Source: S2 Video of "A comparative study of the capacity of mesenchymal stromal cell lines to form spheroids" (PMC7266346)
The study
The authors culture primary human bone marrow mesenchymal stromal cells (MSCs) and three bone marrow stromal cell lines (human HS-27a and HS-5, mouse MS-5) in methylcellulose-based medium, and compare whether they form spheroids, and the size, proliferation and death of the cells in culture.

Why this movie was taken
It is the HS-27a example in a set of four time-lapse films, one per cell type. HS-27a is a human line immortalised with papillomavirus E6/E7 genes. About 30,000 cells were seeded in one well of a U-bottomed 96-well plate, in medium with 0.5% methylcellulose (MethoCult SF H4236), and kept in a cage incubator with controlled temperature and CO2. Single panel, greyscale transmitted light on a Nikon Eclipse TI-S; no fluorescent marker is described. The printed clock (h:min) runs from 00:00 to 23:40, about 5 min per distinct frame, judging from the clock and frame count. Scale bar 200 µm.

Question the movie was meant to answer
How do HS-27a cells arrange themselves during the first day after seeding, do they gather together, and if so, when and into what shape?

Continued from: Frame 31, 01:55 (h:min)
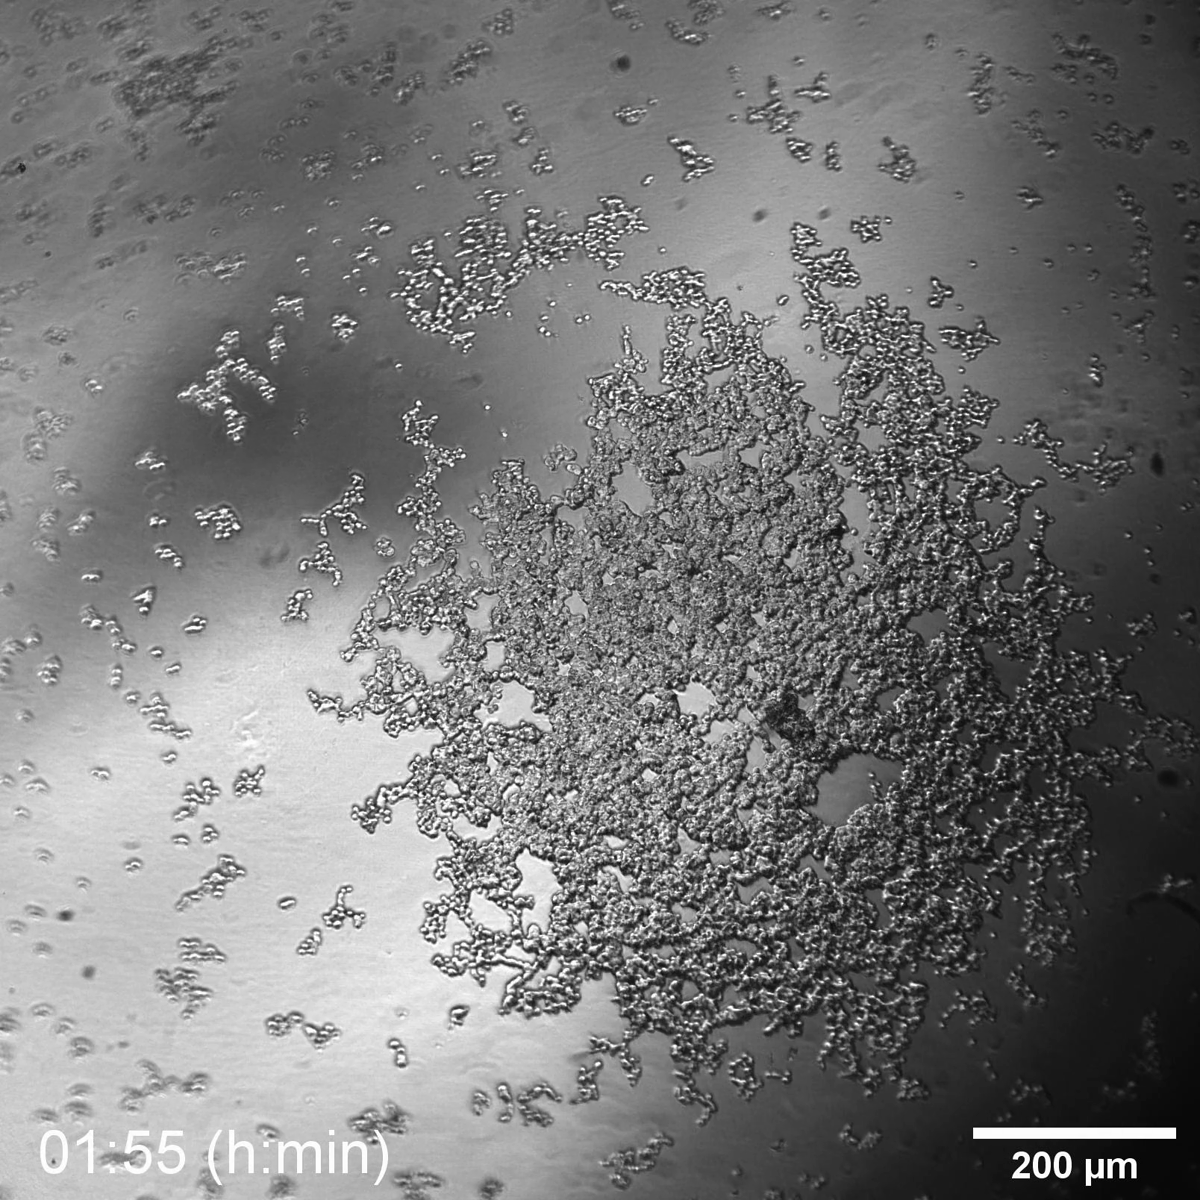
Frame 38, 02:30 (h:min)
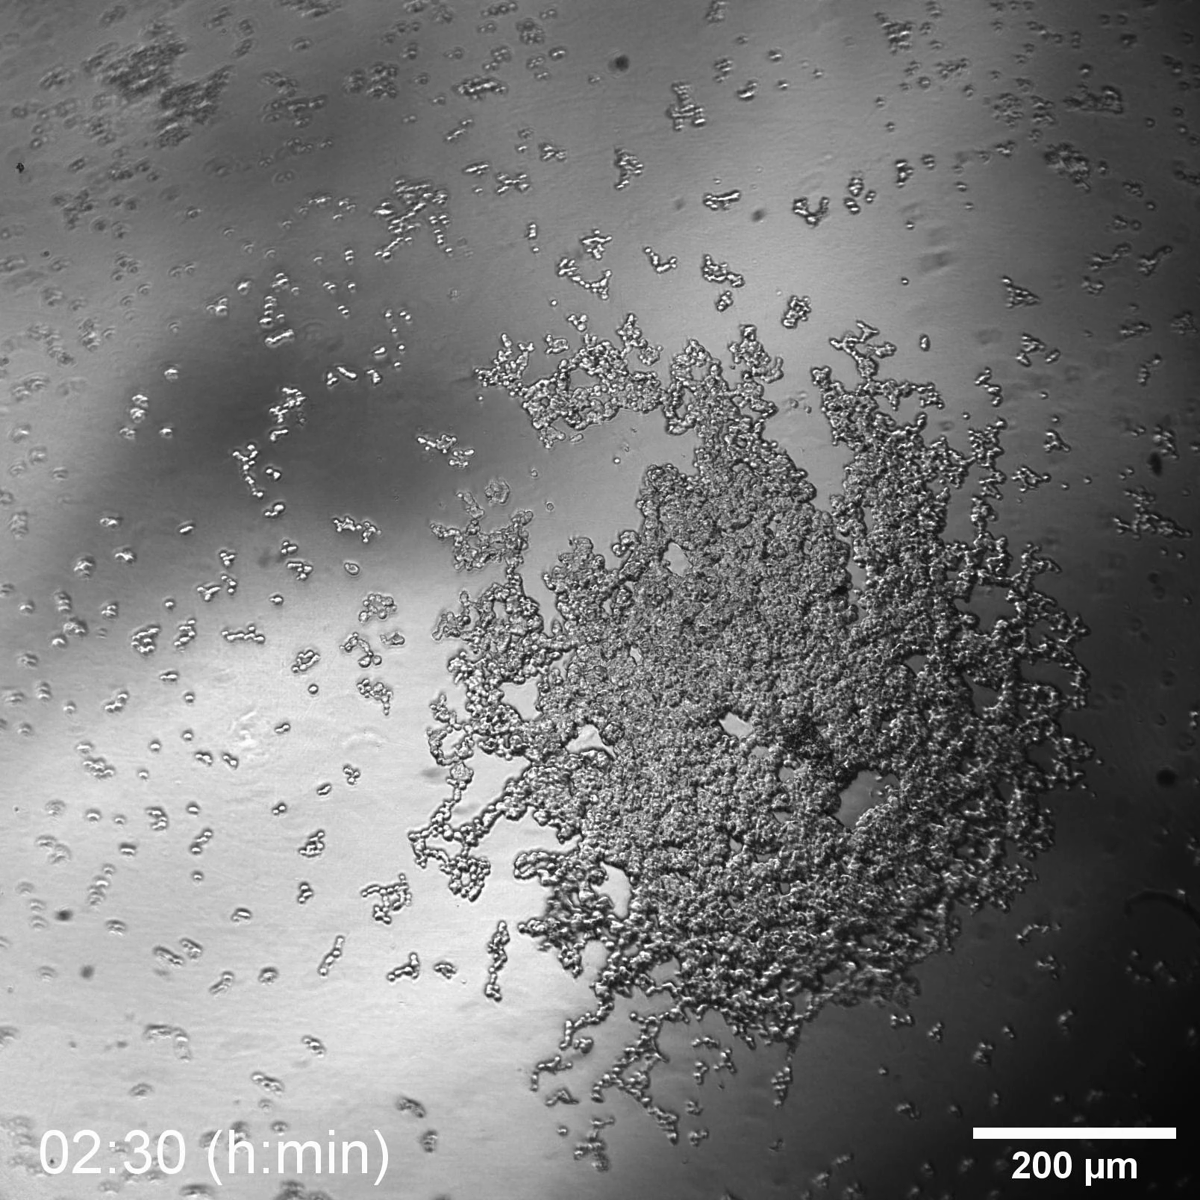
The HS-27a sheet shrinks again by about a fifth in both directions, evenly from edge to edge. Holes on its left move about 70 µm in 35 minutes and those beside the dark clump about 40 µm, while cells near the lower right margin hardly move, so everything between is drawn together toward that side. Free rafts still head for a place more than 200 µm from this focus, so the sheet is contracting off the low point, probably because its lower right part grips the plastic. The hole beside the clump has shrunk to roughly half its area, and the core is now almost continuous.

New cells still arrive. The large upper raft bridges to the sheet early in the interval, then settles as an arch around a bare notch. At the lower left, chains a few cells wide join as loops and arms without rounding up, so contacts hold on touch but cells rearrange little afterwards, probably because junctions are still weak. Darker patches on that edge may be cells starting to overlap.

A push from late arrivals would be strongest near the edge that receives them, whereas this shrinkage is uniform, which favours tension carried through cell contacts. Whether actomyosin supplies it is not shown. The ragged outline and distinct round cells show that no spheroid exists yet.

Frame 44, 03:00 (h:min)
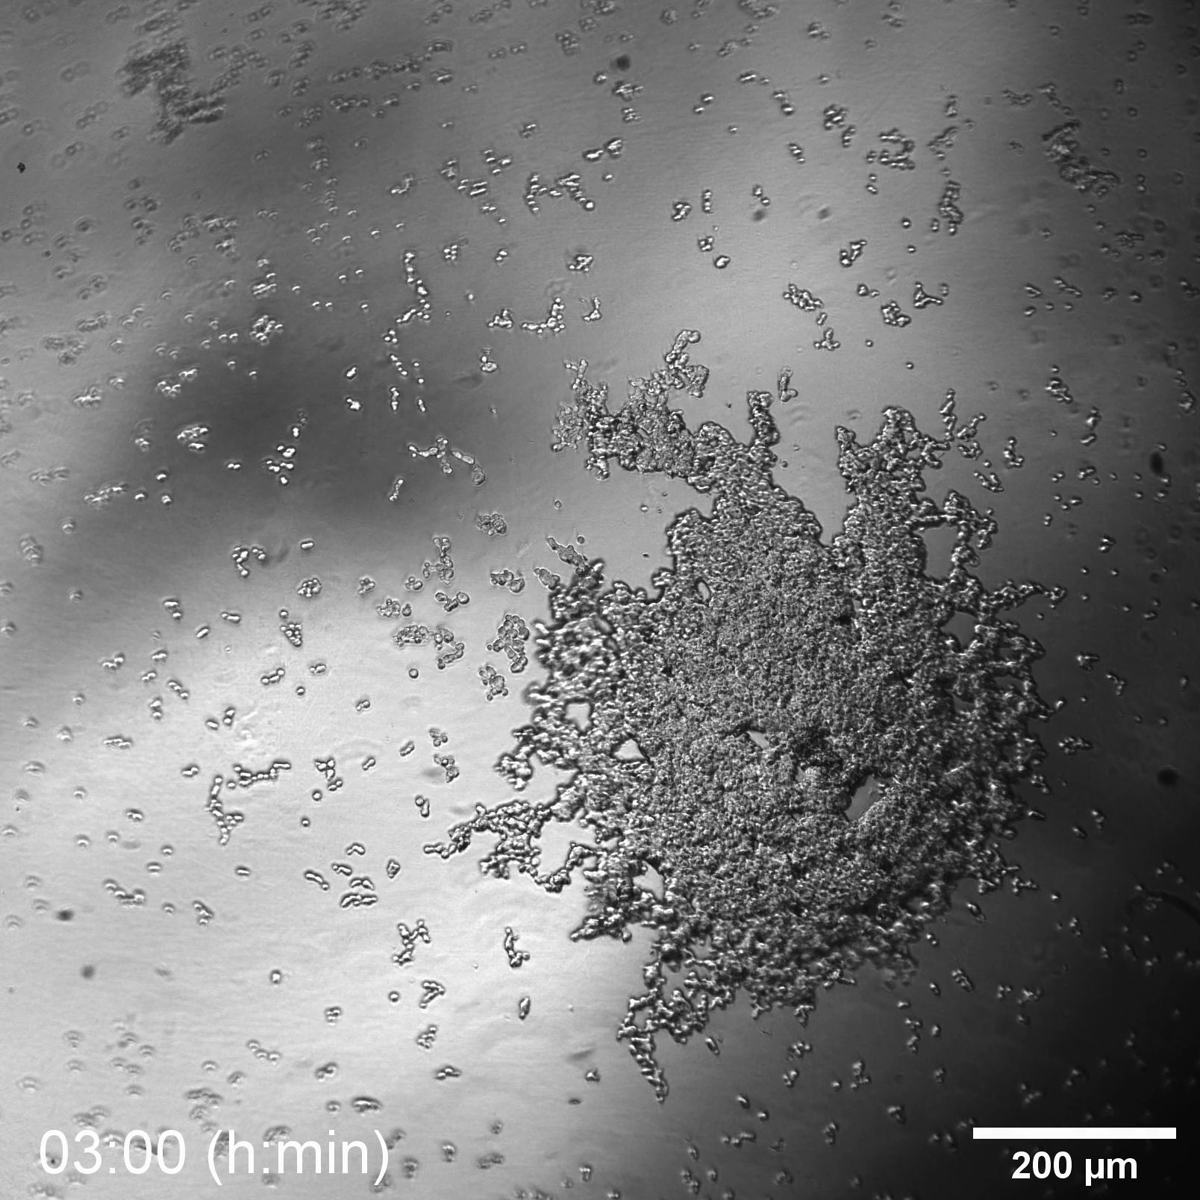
HS-27a cells at the margin are now folding and heaping onto the sheet as it draws in from all sides. On the left, loops of chains present at 02:30 shorten and collapse inward by about 02:45, and that rim becomes coarser and less sharp, probably because cells overlap in layers. My remark that joined cells rearrange little afterwards was too strong: contacts hold, yet the chains bend and swing, as weak, flexible junctions would allow.

Delivery continues. A raft on the upper slope slides about 10 µm/min and joins the arch near 02:55, while a lower-left chain docks and encloses a new gap. Holes on the left travel about 40 µm toward the far side, but the one beside the dark clump stays put and narrows, because it lies near the focus of the contraction.

The sheet shrinks by about 15% in both directions in half an hour, and the right margin retreats by roughly 35 µm although few cells arrive there. The focus still lies more than 200 µm from where loose cells converge, so the weight of edge cells on the slope cannot account for it. Tension through cell–cell contacts fits better; actomyosin is a plausible source, but unproven. Cells remain round and distinct.

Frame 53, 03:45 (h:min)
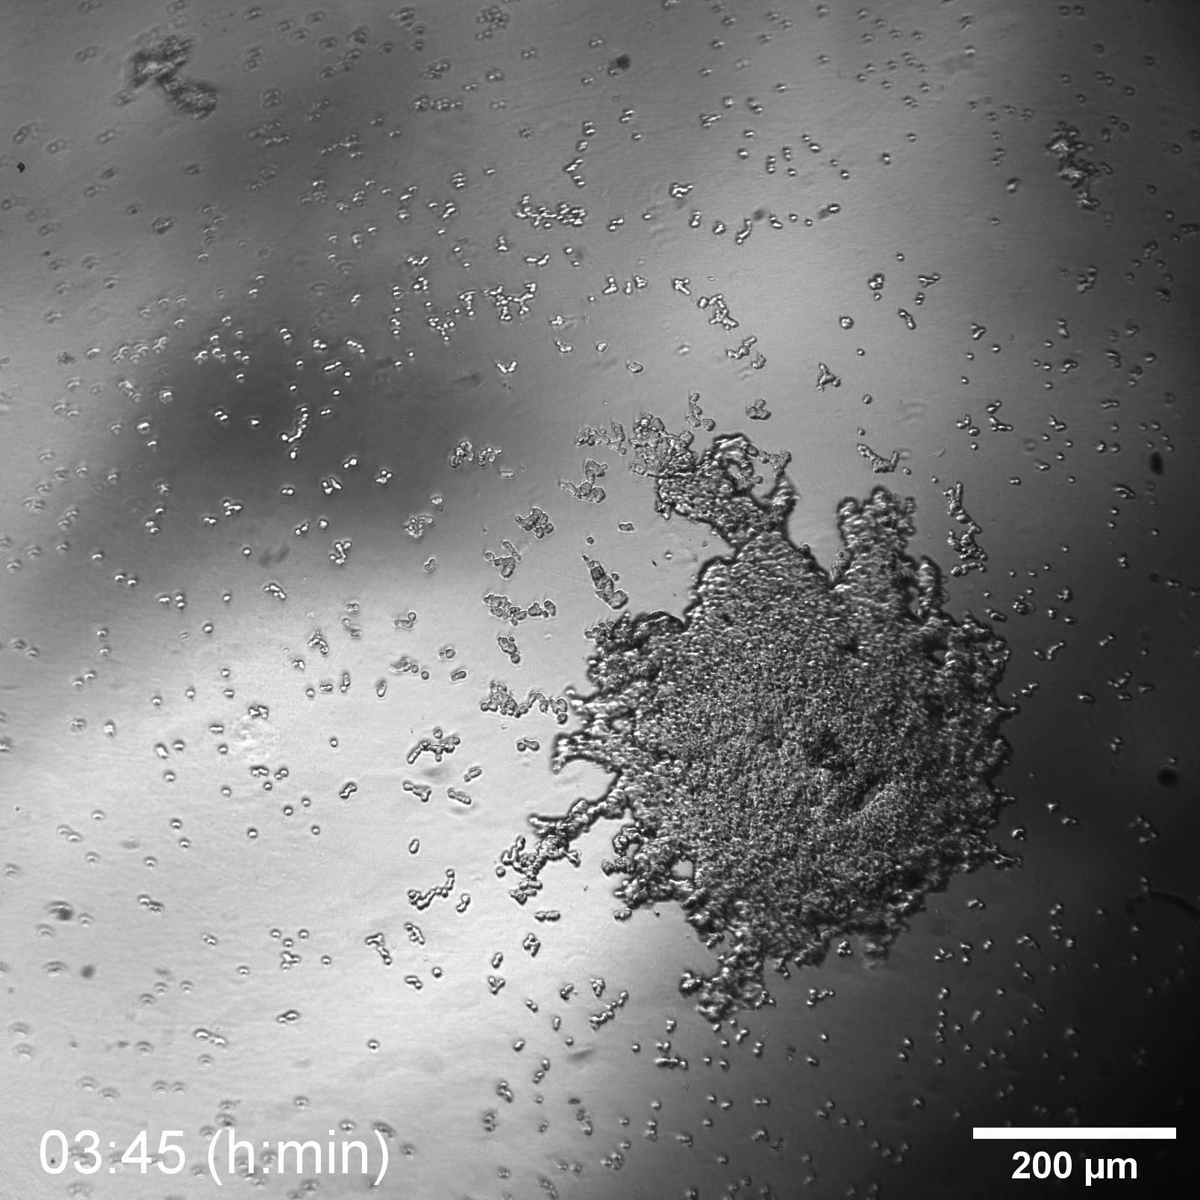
HS-27a cells have closed their sheet into a nearly continuous disc and are drawing its margins in. The central and left-hand holes vanish by about 03:25, and the hole beside the dark clump is reduced to a dark crease, probably where cells overlap. One small gap survives at the lower left.

The left margin retreats by very roughly 60 µm and the right by about 35 µm, while new rafts are still being added. More cells on a smaller footprint must mean tighter packing, layering or both. Projections now shorten as well as move: the thin lower tail folds into a lump by about 03:25, the upper arms grow blunter, and a lower-left chain swings as it is drawn in.

Blunting edges suggest tissue-like cohesion, with adhesion and actomyosin tension reducing exposed surface, as in other spheroids. The disc shrinks by another 17% or so, evenly, and still about a point roughly 250 µm from where loose cells converge. Gravity on the slope would favour that meeting place instead, so it cannot be the main force here. Cells remain granular and the outline ragged, so this is a thickening sheet, not yet a spheroid.

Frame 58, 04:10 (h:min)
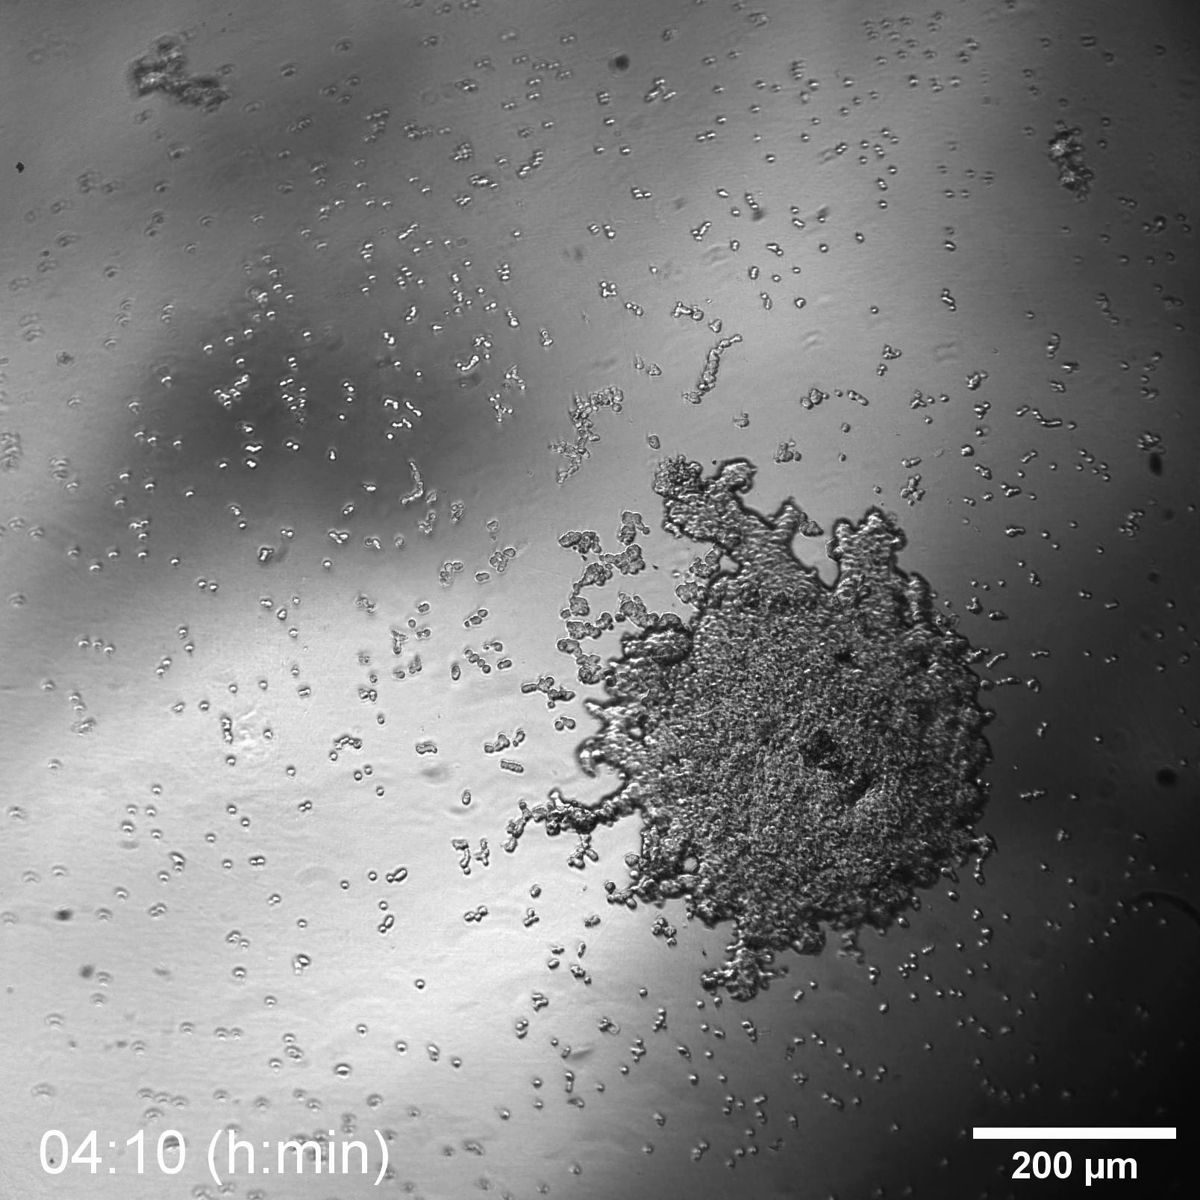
HS-27a cells continue to draw their disc inward, but more slowly, as the supply shifts from large rafts to small clusters. One last sizeable raft docks on the upper right shoulder by about 03:55. Farther out, a chain on the upper slope slides roughly 8 µm/min, while clusters near the left margin creep only about 2–3 µm/min, as expected where the wall flattens. Those clusters link end to end into a lacy string that reaches the rim by 04:10, again supporting sticking on contact.

The upper arms, left rim and lower tail retract by some 20–30 µm and the right margin by less, whereas the dark clump barely moves. The lower-left arm swings and straightens without breaking, so its junctions bear load. The remaining lower-left gap narrows to a pinhole.

The disc shrinks by about 7% around a point inside itself, near the clump, and does not travel, although loose cells are converging well over 100 µm away. It is therefore probably held by the plastic while tension between cells, perhaps from actomyosin, shortens it. The granular surface and ragged arms show that no compact spheroid has formed.

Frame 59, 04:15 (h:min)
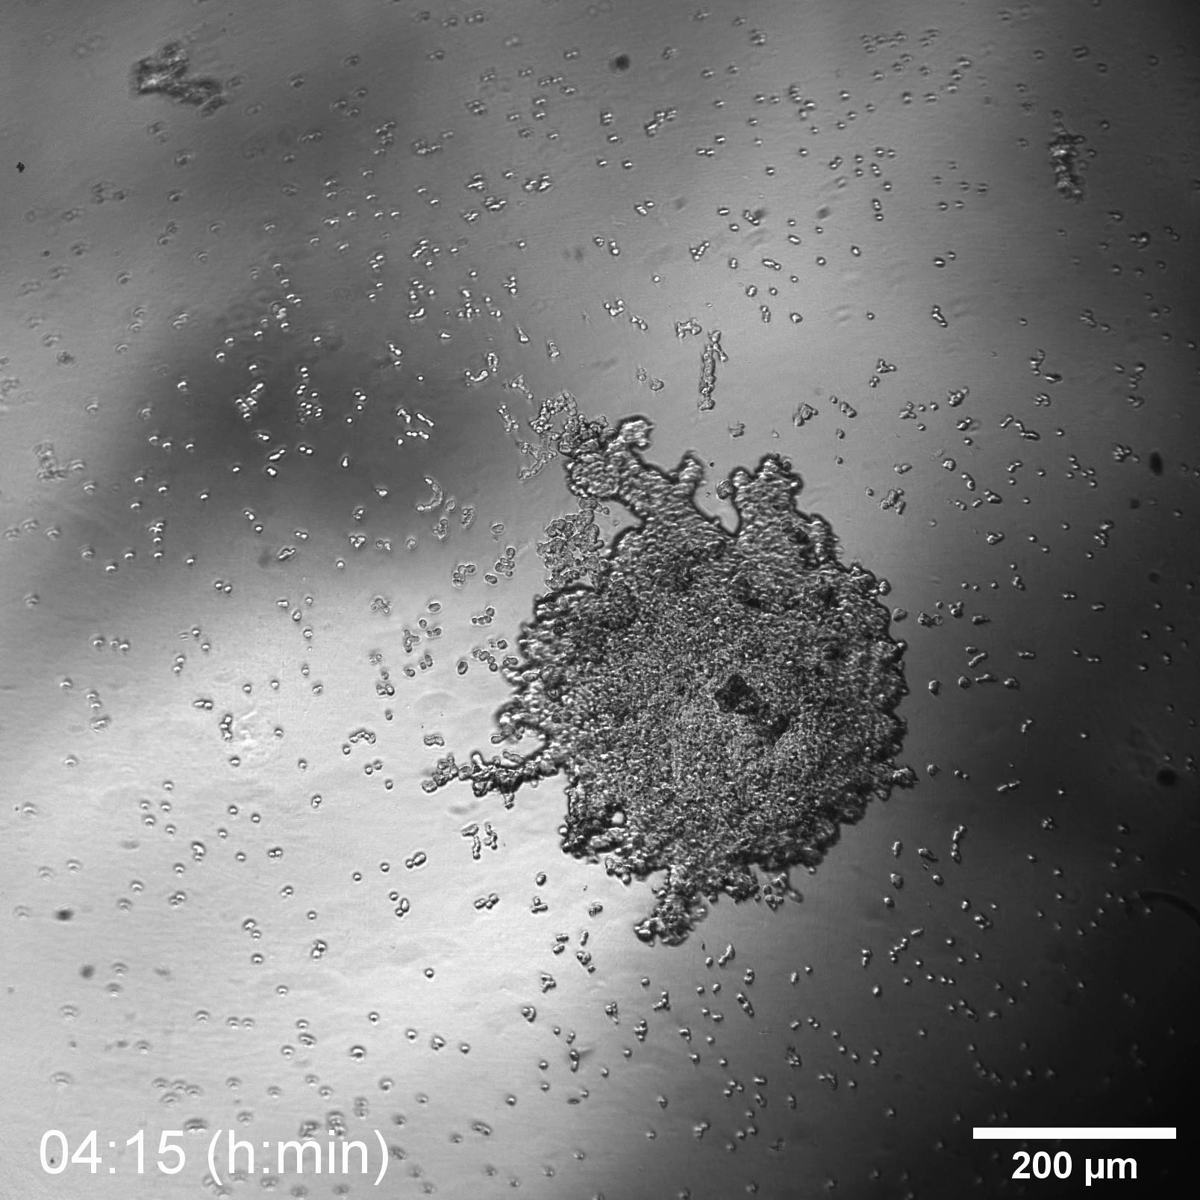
The HS-27a disc has just slid as a single body across the well floor, carrying its dark clump, arms, tail and lower-left pinhole together by roughly 100 µm toward the upper-left side in 5 minutes. Nearby loose cells and distant clusters move far less, so neither a stage shift nor uniform flow explains it. At about 20 µm/min, crawling can be excluded. The slide carries the disc toward the place where loose cells had been converging all along, so it had probably been held off the lowest point of the well by its grip on the plastic. When those weak attachments gave way, it slipped downhill. A jolt is less likely, because it should also have scattered the loose cells.

The disc keeps its width of about 400 µm and tears nowhere obvious, so its cell–cell contacts outcompete its grip on the substrate, a condition that favours spheroids. As it moves, it sweeps up the lacy string, crumpling it into a loose patch against the left shoulder, and its upper arm meets another raft. The clump looks larger and new dark patches appear, probably local buckling or overlap. This is displacement, without overall compaction.

